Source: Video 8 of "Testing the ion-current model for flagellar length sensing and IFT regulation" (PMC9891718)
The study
The authors measure and manipulate calcium in the flagella of living Chlamydomonas reinhardtii, a green alga with two flagella, and quantify intraflagellar transport (IFT), the motor-driven movement of protein trains between the flagellar base and tip. They test a model in which calcium entering the flagellum tells the cell how long it is and sets how much IFT enters.

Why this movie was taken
It is the added-calcium condition in a set with control, ppr2 calcium-channel mutant and EGTA-treated cells. The fla3 mutant cell expresses KAP-GFP, a GFP-tagged subunit of the kinesin-2 motor that carries IFT trains towards the tip; brightness reports where KAP is. 1 mM CaCl2 was added. Cells were imaged while regrowing flagella after pH-shock removal, on a poly-lysine-coated coverslip under agarose, by TIRF microscopy. Single greyscale panel, 20 frames per second, played in real time; about half the file's frames are duplicates. No clock is printed. Scale bar 5 µm.

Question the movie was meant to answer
How does KAP-GFP move along the flagella when external calcium is raised, and how much of it enters from the base?

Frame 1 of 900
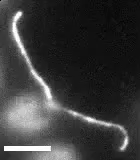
This Chlamydomonas cell is regrowing its two flagella, each an axoneme of microtubules inside a sleeve of membrane. Flagella make no protein of their own, so tubulin and other parts arrive by IFT. Trains assemble at the base and heterotrimeric kinesin-2 walks them to the tip; dynein returns trains, whereas in earlier work on this alga KAP left the tip by diffusion (PMC5662288). The fla3 mutation lies in the KAP gene, so KAP-GFP reports the motor, not the cargo.

In the model, calcium entry rises with length and restrains further kinesin-2 entry. Added CaCl2 should then reduce the number or size of entering trains; more entry would argue against that feedback.

Both flagella are well into regrowth, about 10.5 µm for the straighter one and about 9.5 µm for the one with the hooked end, near the usual full length of 10–12 µm, and both lie within the shallow TIRF field. KAP fills them from near base to tip, with brighter stretches, especially midway along the hooked flagellum, that are probably trains or clusters of them. The weaker KAP signal where the flagella meet probably reflects the bases rising out of the TIRF field. The hazy glow beside them is probably the out-of-focus cell body. One frame cannot show direction, speed or entry rate.

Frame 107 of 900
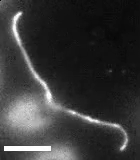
KAP-loaded trains keep entering with 1 mM calcium outside, but unevenly. In the straighter flagellum, a KAP-bright train leaves the proximal shaft about a second in and walks past the middle into the distal part at about 2.5 µm/s, the steady, one-way motion expected of kinesin-2. The mid-shaft behind it dims, so it is a gap in supply; photobleaching would not thin one stretch so selectively. Another train is already leaving the base to fill that gap as the interval ends.

In the hooked flagellum, KAP reaches the very tip within the first two seconds, so the hook is on the delivery route. A broad KAP stretch follows it from mid-shaft to the bend at only about 1.4 µm/s, perhaps several trains bunched or pausing rather than one. Behind it, new KAP spots appear proximally, one at a fixed place about 1.7 µm out.

Diffuse KAP fills the shafts between trains, which could include motor diffusing back; no discrete spot clearly returns. Neither flagellum visibly lengthens, as expected over seconds. Whether calcium reduced entry requires the control.

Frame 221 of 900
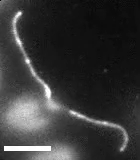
Kinesin-2 is carrying trains outward one after another, now clear enough to follow individually. In the straighter flagellum, one KAP-bright train leaves the proximal part and a second follows about a second later; at the end they sit about 2 µm apart in the middle to distal shaft. They advance at about 2.7–2.9 µm/s, somewhat above the 2.1 ± 0.4 µm/s measured for anterograde IFT in this alga (PMC5662288) and far too directed for diffusion. Two trains in the hooked flagellum move at about 2.5 µm/s, with fresh KAP entering behind. So 1 mM calcium has not stopped kinesin-2 entry or walking.

The bright patch near the straighter flagellum's base persists while trains depart, so it is probably a standing KAP pool feeding them, although closer contact with the glass could brighten it too. Its brightest part is saturated, so modest filling or draining would not show. The hooked flagellum has a similar fixed patch, which brightens as a new load comes out from the base.

The shaft between trains and around the distal bends has dimmed, through fewer or smaller recent arrivals or through bleaching. No discrete KAP spot clearly returns baseward, which fits diffusive return but cannot prove it.

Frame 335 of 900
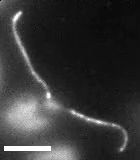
KAP-carrying trains are now reaching both tips, while the straighter flagellum's supply begins to run lower. The second train seen earlier walks on to this flagellum's tip at about 2.9 µm/s and arrives roughly two seconds into the interval; the last micrometre brightens, fades within about a second, then brightens again as later trains come in. These brief rises suggest kinesin-2 stays only a short time before leaving, probably by diffusion.

About four more trains leave this base, less than a second apart, and then a lull of about a second follows. The basal KAP patch shrinks as the last of them pulls away from it, leaving a small spot that brightens again within about a second. This supports a pool that feeds trains and refills, though a new train pausing there would look similar.

In the hooked flagellum, a train crosses from mid-shaft to the tip at about 2.5 µm/s, passing the bend without stopping. Behind it, a fresh load emerges from the base but halts at the fixed proximal patch, making that patch the brightest part of the flagellum. By the end, several KAP spots lie close together in the proximal half. Sister flagella thus load differently over seconds with the same calcium outside, so a short dip cannot be read as calcium-induced inhibition.

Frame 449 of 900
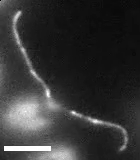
Kinesin-2 keeps delivering trains into both flagella, and the hooked one now sends a particularly KAP-rich train outward. This train leaves the proximal third after a short hold and crosses the mid-shaft at about 1.9 µm/s. It dims and spreads at the bend, where some KAP stays at one place for about a second while faint KAP spots appear in the hook. It has therefore probably paused and broken up, with part of it going on, although rising slightly out of the TIRF field would also dim it.

A second bright KAP cluster follows, creeping from the proximal third toward mid-shaft at less than 1 µm/s. That is far slower than most trains here, so it may be partly held, for example through attachment to the glass; in earlier work IFT trains paused at surface-adhesion sites in a calcium-dependent way (PMC3679542). The most proximal KAP spot stays in place throughout and brightens again as more KAP emerges, so it is probably a standing pool.

In the straighter flagellum, tip KAP dims unevenly, while its basal patch brightens and shrinks and small trains reappear along the shaft. No discrete spot clearly returns from the tip, which still fits diffusive return. Loading with 1 mM calcium thus looks pulsed rather than shut off.

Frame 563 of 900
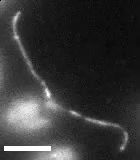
A KAP cluster has stalled in the middle of the hooked flagellum. The bright cluster that was creeping outward slows to a stop about 5 µm along and holds there, shifting only fractions of a micrometre, for the rest of the interval, nearly three seconds. Kinesin-2 would normally cross half a flagellum in that time. The cluster may be tethered through its membrane cargo to the glass, or jammed on the axoneme; the movie does not report which.

The stall does not block the track. Some KAP, either shed by the cluster or carried by a train passing it, moves on through the bend and along the hook at about 2 µm/s, and then gathers in the last micrometre at the tip. The standing proximal patch persists behind.

The straighter flagellum shows no stall in its shaft but receives only faint trains, which leave it nearly smooth for two to three seconds. Its basal pool swells, shrinks, swells again and then stretches outward at the end, as a new train starts to pull away. A small KAP spot before the distal bend moves outward. With 1 mM calcium, walking persists while release remains intermittent.

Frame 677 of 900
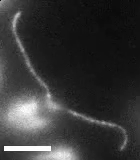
The straighter flagellum releases a clear KAP-rich train that walks its whole shaft. As the basal pool stretches outward and then contracts to a compact spot, this train separates from it and travels to the tip at about 2.5 µm/s, taking some 3.5 s. A fainter train follows about a second later. The pool then swells again, and as it drains another train leaves and reaches mid-shaft by the end at about 2.6 µm/s. Draining of the pool and departure of a train thus coincide twice, which supports reading it as a store that loads and releases kinesin-2, although the departing train accounts for part of the drop. The pool ends low.

In the hooked flagellum, the stalled KAP cluster stays about 5 µm along throughout, dimming slowly, so it is held rather than walking. The proximal patch behaves differently: it breaks up within about a second as KAP moves outward from it, and later partly refills, so it turns over.

Both shafts end dimmer and more even. Fewer motors per train is one explanation, but bleaching of KAP already inside would add to it. Calcium was present from the start, so this dimming cannot be assigned to it.

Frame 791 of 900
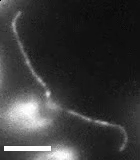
KAP loading rebounds in both flagella, so the earlier low was at least partly a pause in supply; bleaching alone cannot recover. In the straighter flagellum, the basal pool brightens and drains as a train leaves it, and this train walks almost to the distal bend at about 2.5 µm/s. The pool refills over about two seconds and releases another train, which has reached about 2.5 µm out by the end, while a compact KAP spot remains at the base. This repeat strengthens the store-and-release reading. Tip KAP brightens as an earlier train arrives and then declines, without a discrete returning spot.

In the hooked flagellum, the cluster that had been stalled in mid-shaft moves again: it advances nearly 2 µm toward the bend at about 1.4 µm/s and halts there, fading. Its release shows that the motors, or the hold on them, could still switch state after several seconds. Meanwhile a separate KAP-rich train emerges from the base at about 2 µm/s, slows to about 1.4 µm/s beyond the proximal third and broadens in mid-shaft. Trains slow or stop in this flagellum but not in its sister's shaft, so a local cause such as contact with the glass is likelier than a general effect of calcium on kinesin-2.

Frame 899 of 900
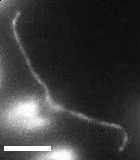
Kinesin-2 sends a whole basal load out as one train in the straighter flagellum. The compact KAP spot near its base, which had looked like a contracted pool, leaves intact and can be followed through mid-shaft to the distal bend, covering more than 8 µm in about 3.4 s. That is about 2.4 µm/s on average. It starts nearer 1.6 µm/s, perhaps because it accelerates or briefly pauses before steady walking. The train released just before it spreads out and fades in the proximal half. As the second train travels it too becomes fainter, through motor loss or bleaching.

The base behind it stays low for about two seconds, then partly refills with stretched, diffuse KAP without another bright train leaving. This supports load, release and reload, with the reload weaker than before.

In the hooked flagellum, KAP brightens again proximally, and a faint train walks through mid-shaft toward the bend at about 1.9 µm/s. No cluster stalls as long as before.

Both shafts are now dim, with diffuse KAP down to little more than a third of its starting level, while the trains stand out from it almost as strongly as at first. Thus 1 mM calcium leaves entry and walking intact; whether trains are fewer or smaller needs the control, ppr2 and EGTA movies.

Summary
This Chlamydomonas cell supplies both regrowing flagella with KAP, part of heterotrimeric kinesin-2, which walks IFT trains from base to tip. The recording lasts about 30 s, and KAP fills both flagella at the start. Trains walk outward from the first seconds and are easily followed by 7 s. In the straighter flagellum they move at roughly 2.0–2.9 µm/s, at or a little above the usual anterograde speed (2.1 ± 0.4 µm/s, PMC5662288). Between about 8 and 11 s trains reach both tips; tip KAP rises briefly with arrivals and declines without a discrete returning spot, consistent with the diffusive return known from earlier work. The straighter flagellum's basal pool repeatedly swells and drains as trains leave, clearly at about 19, 21, 23 and 26 s. In the hooked flagellum many trains slow, and one KAP cluster stalls in mid-shaft from about 16 to 23 s before moving on. In the last 4 s a compact basal load walks to the straighter flagellum's distal bend at about 2.4 µm/s. By 30 s diffuse KAP in both shafts has fallen to little more than a third of its starting level, and neither flagellum has lengthened, as expected over so short a time.

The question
With 1 mM calcium outside, KAP still enters both flagella in uneven pulses and moves mainly outward at near-normal speed. The movement part is answered clearly: frame 221 shows two separate trains, and frames 563–677 and 791–899 each contain a train followed from the base to the distal end. How much enters is answered only partly. Trains recur at roughly 0.6–0.9 per second in each flagellum, similar to counts made the same way in the single control and EGTA cells, but noise adds false trains, so a modest reduction would be missed. Shaft KAP falls about threefold here, whereas it holds steady in the control, ppr2 and EGTA movies. That could mean weaker loading or more bleaching in this cell; one cell, with display scaling unknown, cannot decide. Testing the feedback needs train frequency and raw intensity at matched lengths in many cells, plus flagellar calcium measurements.

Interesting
1. The straighter flagellum's basal KAP pool swells, drains as a train leaves, and refills. Motors may accumulate until a train is released. I am fairly confident of turnover, less so of a threshold. Measuring pool and train size together in many cells could test whether one predicts the other, and bleaching the pool could show whether its KAP feeds the next train.

2. A KAP cluster in the hooked flagellum halts for about 7 s and then walks on, while trains in its sister's shaft show no such hold. IFT trains are known to pause at surface-adhesion sites when calcium is present (PMC3679542), so tethering to the glass is plausible. But stationary KAP also appears in the control and EGTA movies, so added calcium need not be the cause. Confidence in the stall is high, in its cause low. Imaging cargo and motor together across calcium levels would test this.

3. Diffuse flagellar KAP fades much more than the trains' contrast, while the cell-body glow, and that of a neighbouring body, brightens. Bleaching of KAP that lingers in the flagellum, with fresh motor still arriving, fits this. Retention of KAP in the cell body is possible, but chloroplast autofluorescence is likelier, so confidence is low. Raw intensities, cells without GFP and reduced illumination would separate these, and recovery after bleaching a flagellum would show how much fresh KAP still enters.

